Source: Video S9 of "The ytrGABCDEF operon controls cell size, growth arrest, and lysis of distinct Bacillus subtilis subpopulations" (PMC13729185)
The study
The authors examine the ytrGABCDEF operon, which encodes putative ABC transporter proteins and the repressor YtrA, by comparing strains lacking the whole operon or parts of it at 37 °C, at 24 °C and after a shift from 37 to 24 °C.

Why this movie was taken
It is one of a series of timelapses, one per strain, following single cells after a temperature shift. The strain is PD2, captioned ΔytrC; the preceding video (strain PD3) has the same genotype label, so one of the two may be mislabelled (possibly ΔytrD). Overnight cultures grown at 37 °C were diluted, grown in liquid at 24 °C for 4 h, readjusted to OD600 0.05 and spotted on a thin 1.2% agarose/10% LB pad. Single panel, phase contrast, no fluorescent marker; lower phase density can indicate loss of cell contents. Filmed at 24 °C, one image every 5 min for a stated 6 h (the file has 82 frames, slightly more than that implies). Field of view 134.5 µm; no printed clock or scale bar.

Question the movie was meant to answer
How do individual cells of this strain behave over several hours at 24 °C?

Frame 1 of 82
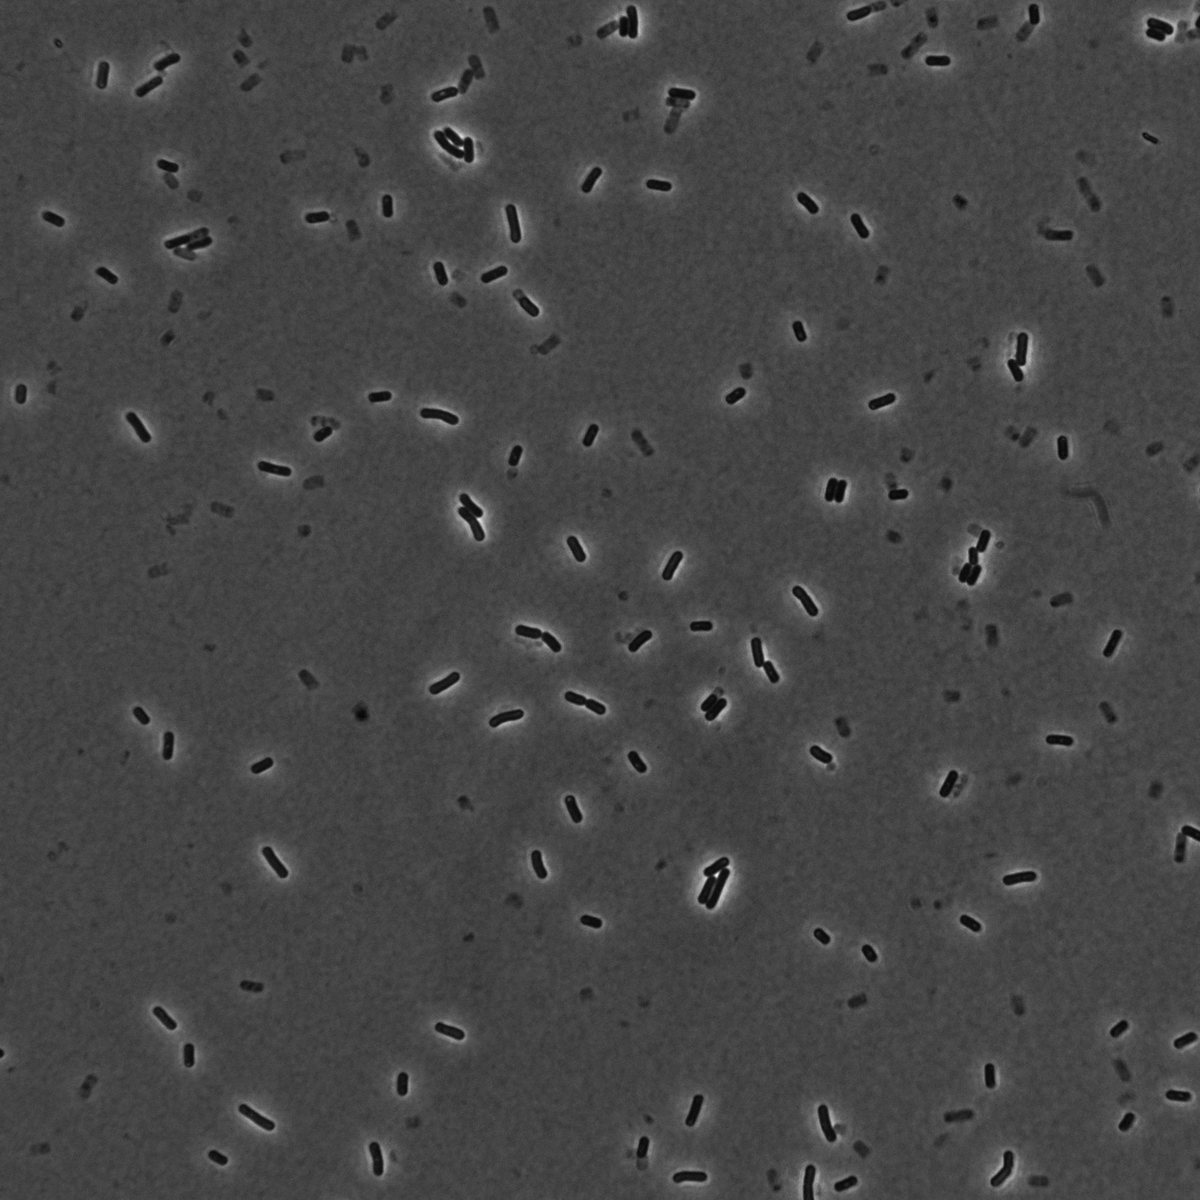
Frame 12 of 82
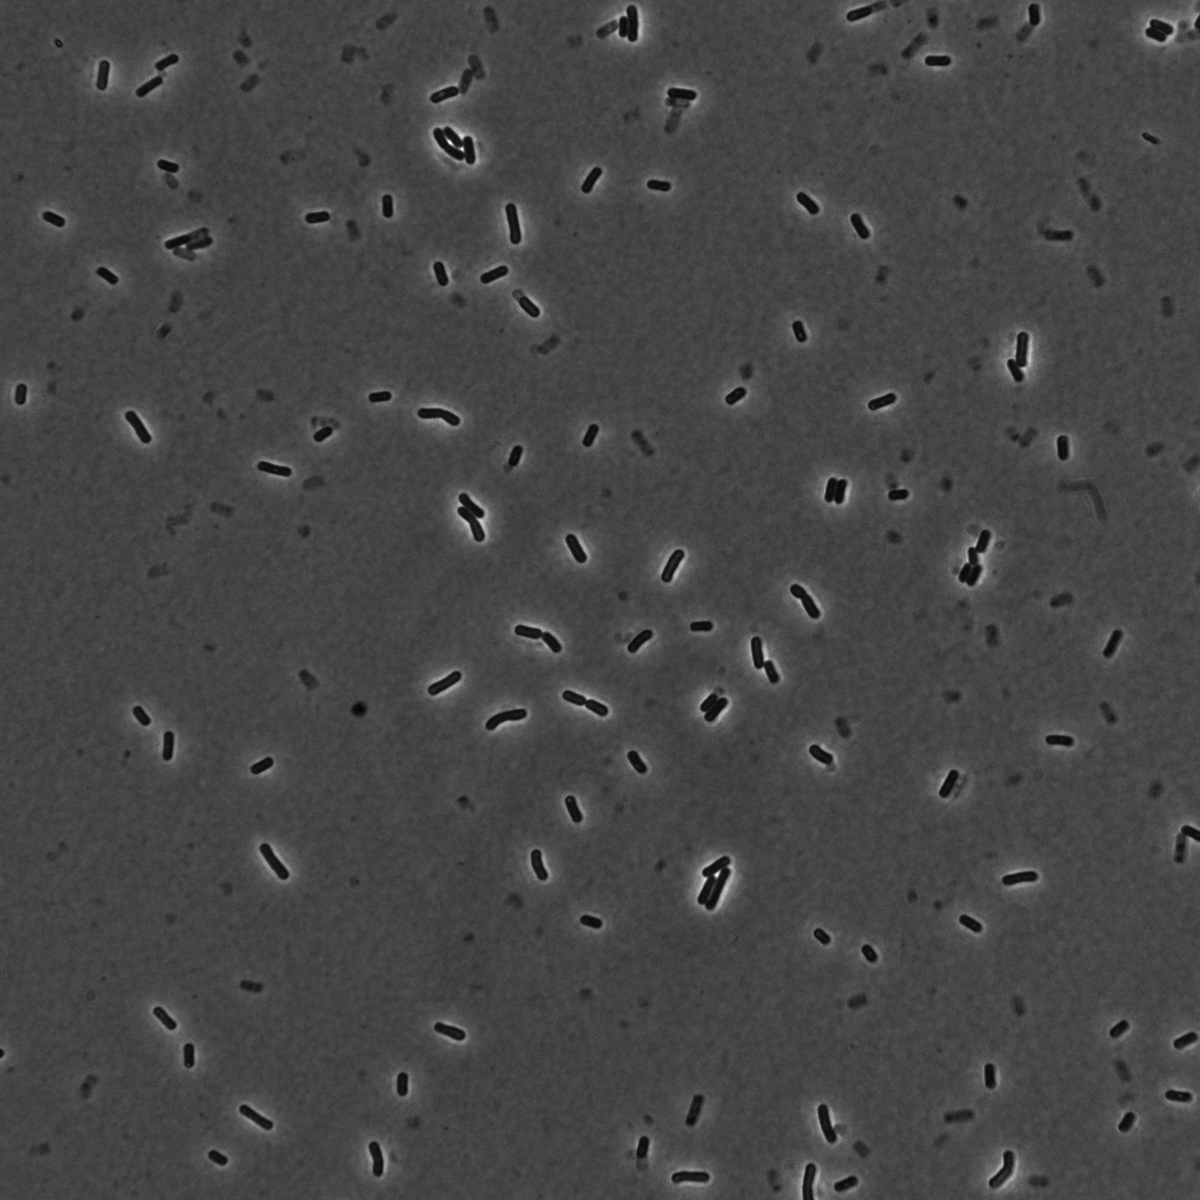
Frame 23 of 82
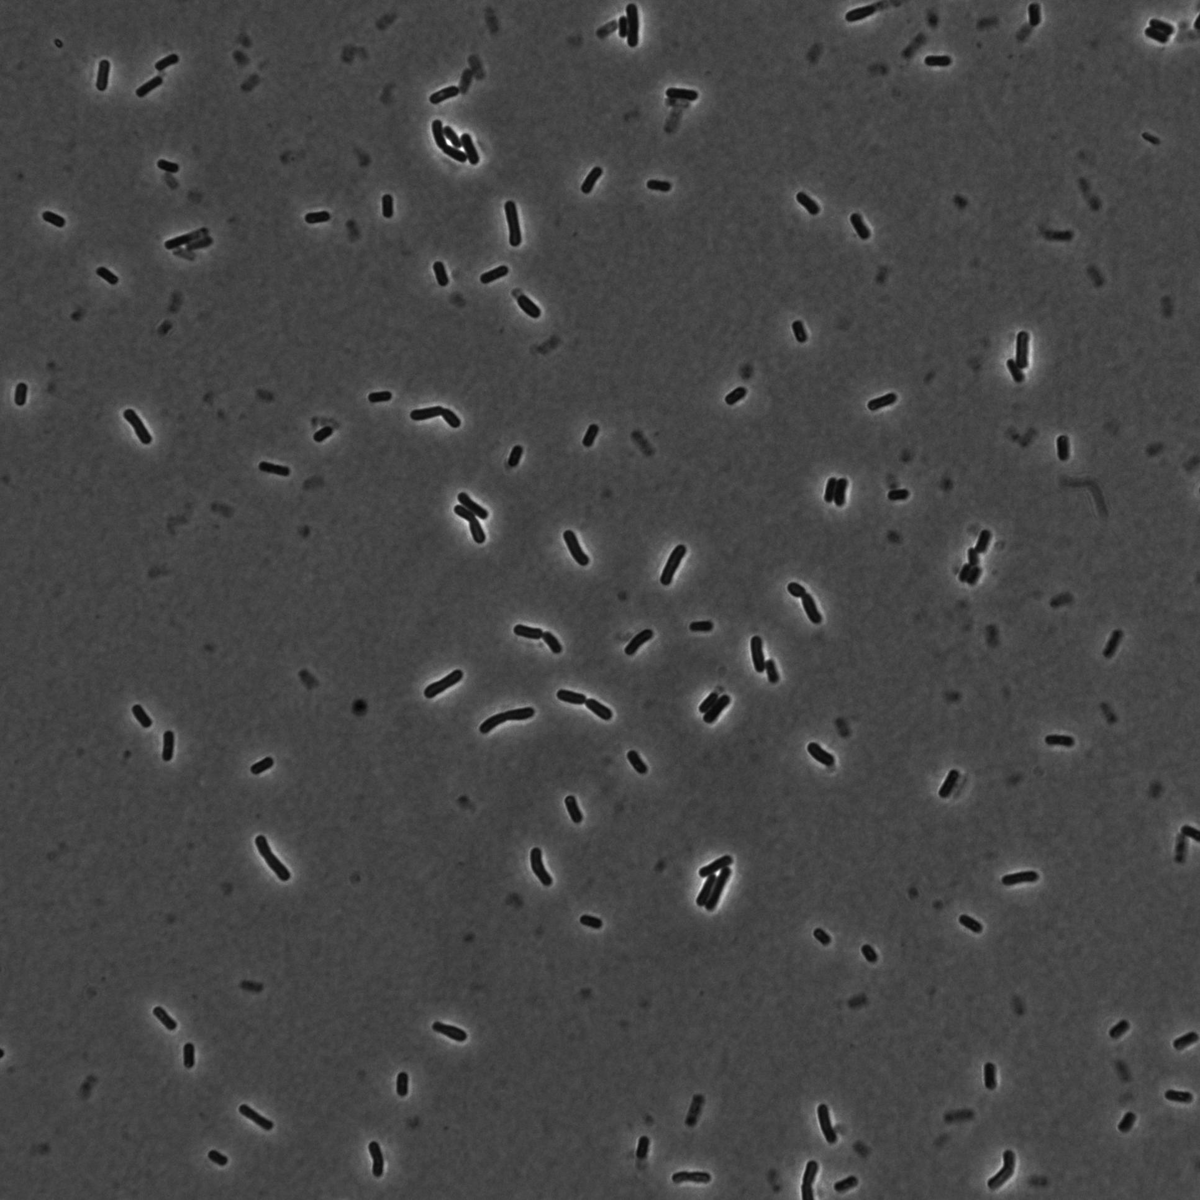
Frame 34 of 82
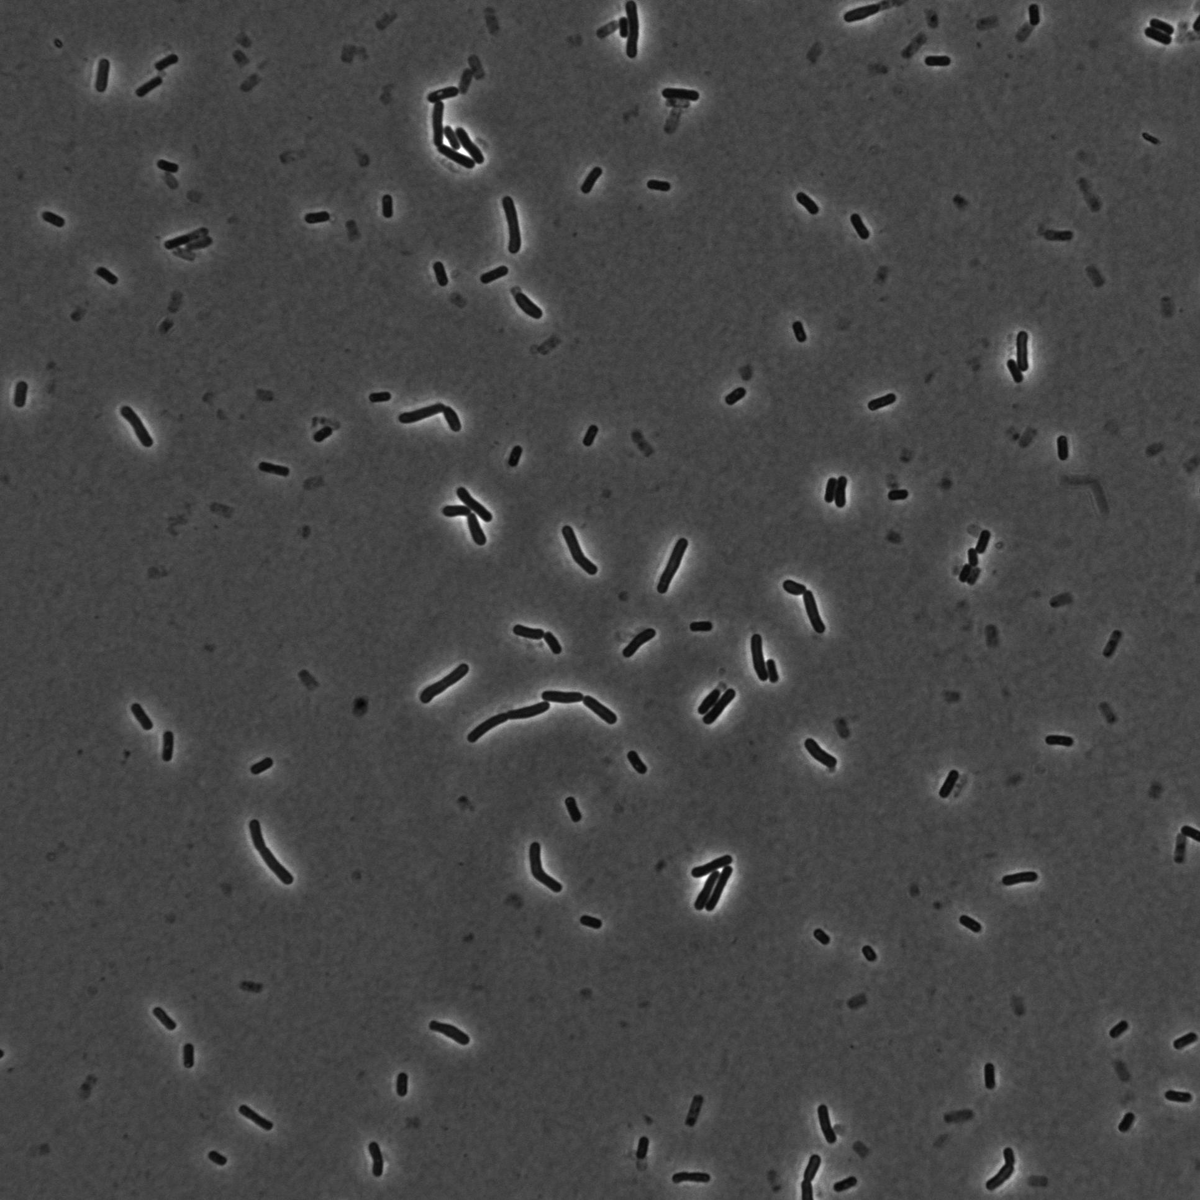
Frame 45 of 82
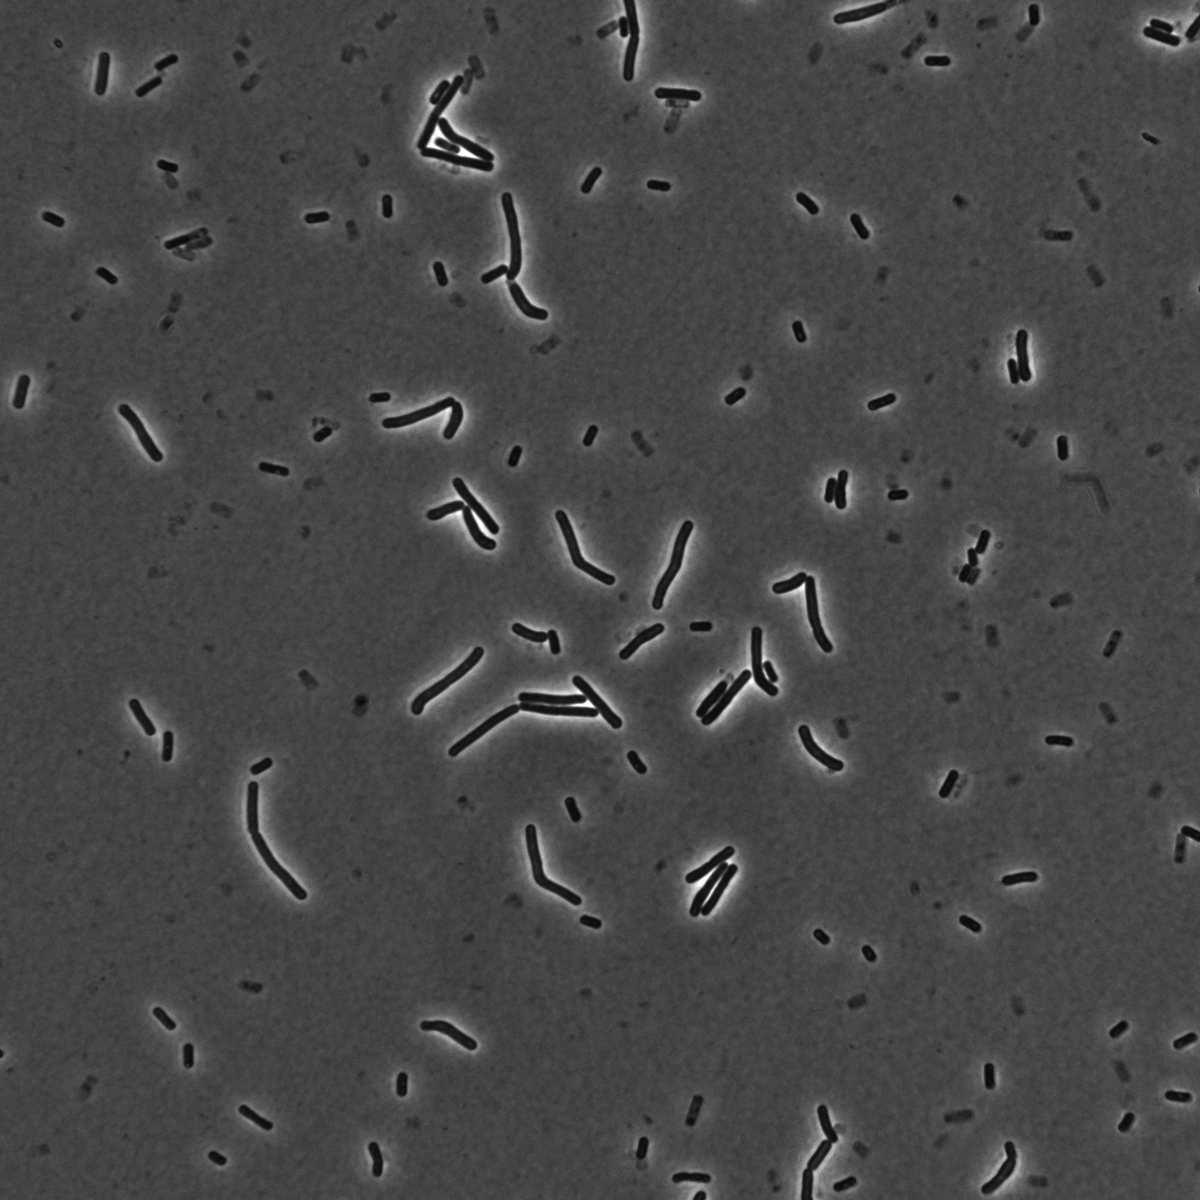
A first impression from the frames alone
Touching end-to-end partners, probably sisters, take opposite fates: one grows and the other stays inert. Seen: in the right-hand pair, both members lie end to end in frame 1. One lengthens into a long chain that joins the right-hand bundle. Its partner keeps its length and dense outline and ends up trapped inside the hairpin (frames 45, 63, 70, 74). In the pair above the central chain, one member slowly lengthens by frames 44-54 while the other stays short and rotates to a sharp angle. Inference: if these are sisters, grower or non-grower fate was set after, or at, their last division, and not by lineage, a suppressor mutation or local nutrients. Unequal inheritance of wall damage, autolysin activity or transporter complexes could do this. The notes treat inert cells as neighbours of growers but do not raise sister divergence.

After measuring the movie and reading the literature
One joined cell grows, its partner stays arrested
In this Bacillus mutant, 4 of 10 pairs of cells joined end to end split into one cell that grows into a long chain and one that does not, as the authors already report in general terms, and this is no more often than random pairing of the same cells would give.

The needed test came out against the strong reading. If partners took opposite fates by some sister-specific mechanism, joined pairs should be discordant more often than shuffled cells. They are not: 4 of 10 end-to-end pairs are discordant against 5.05 expected, and 7 of 14 against 6.94 with side-by-side pairs included. Four of the ten were recognised only because one outline later split, which favours growers; in the six pairs already separate at frame 1, three are discordant against 3.2 expected. The sample cannot exclude moderate effects either way.

The observation itself is real, in both named pairs. Right of centre, the upper cell grows from 3.3 to 7.1 µm by frame 42 while the lower stays at 2.4-2.6 µm, remains phase-dark and is enclosed by its partner's hairpin. Above the central chain, one cell grows from 3.0 to 4.5 µm by frame 48 and the other stays near 2.7 µm. A neighbouring joined pair grows in both halves under the same measurement, and the field does not drift.

Sisterhood of the named pairs is inferred from tip-to-tip hinging, since they divided before filming. Two cases come closer to direct observation. Here, a bent rod resolves into a small upper compartment and a growing lower one; the small one falls apart between frames 70 and 76. In PD3, one dark rod turns pale at one end around frame 20 while the rest elongates. In the whole-operon deletion, one terminal cell folds back on its growing neighbour and pales.

That geometry is the source paper's Fig. S11E, captioned 'Small cells derive from actively growing siblings', and the Results say the same. The central claim is already in print. Only the small, negative pair count is additional.

Size goes with fate but does not settle it. Among about 69 single cells, length predicts growth moderately (AUC 0.80), and the inert partner is shorter in the three separate end-to-end discordant pairs. Against this, one shorter side-by-side cell grew, another discordant pair was near equal in length, and a 2.05 µm daughter grew.

Discordant partners show that shared lineage and surroundings do not completely fix fate. When it was fixed, and whether wall damage, autolysins or transporters were unequally inherited, is untested. Nor is specificity to the mutant shown: most WT cells grow, but one joined WT cell looked static and was not measured, and ΔytrABE showed no such pair in the crop viewed. The supplement indicates that PD2 is ΔytrD.

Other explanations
1) Chance contact of unrelated cells (10-15% for a named pair). For: random pairing gives the same discordance; 3 of 4 side-by-side contacts are also discordant. Against: tip-to-tip contact with a hinge. Does not fit the PD3 rod and hardly the bent rod.
2) Delayed, not permanently arrested, partner (15%). For: growth onset is staggered in this field. Against: no lengthening to frame 48 (both named pairs) or by eye to about frame 63 (right-hand pair), about 4-5 h.
3) Length at birth sets fate (30% as a contributor). For: loner AUC 0.80; inert one shorter in 3 of 3 separate end-to-end discordant pairs. Against: in one side-by-side pair the shorter cell (about 2.2 vs 3.2 µm, grid reading) grew; one side-by-side pair was near equal in length; a 2.05 µm daughter grew. Small size may be result, not cause.
4) Inert partner already dead or dying. For: one small compartment disintegrates at frames 70-76; others pale. Against: the named partners stay phase-dark while traceable. No viability dye; undecided.
5) Unequal inheritance of wall damage, autolysin or transporter (first reader's idea): not testable here.
6) Drift or focus artefact: not supported.

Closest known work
PMC13729185 (opened; source): the same phenomenon, stated and illustrated. What remains is only a small pair count in one movie, with a null result. PMC13729164 (opened at passages): companion YtrG paper, same non-growing small cells and lysis; no sister analysis in those passages. PMC11773413 (opened at passages): E. coli regrowth after starvation compares a cell with its sister and finds high reproducers tend to be phylogenetically proximal; different organism and stress. PMC4822139, PMC7932692, PMC6137065 (not opened; search abstracts only): growth-resumption memory, sister divergence and pole-age asymmetry; leads, not tests.

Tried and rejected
Excess discordance in joined pairs over random pairing: came out against. Enrichment of growers in joined pairs: withdrawn, because the pair list was selected partly by later division. Length as full explanation: rejected, three exceptions. Drift and splices: none found. Short partner elongating at full resolution: no. Automatic segmentation mis-splits the bent rod and one pale grower (frames 30-36), and merges that grower with its partner at frames 42-48, so its 6.05 and 6.38 µm values are upper limits and not used; elongation of that cell is read by eye. Tests needed but not run: observed kinship for the named pairs (impossible here), viability or pole-age marker (absent), a WT pair census, and a blinded second scorer; no tool calls remained for the WT census.

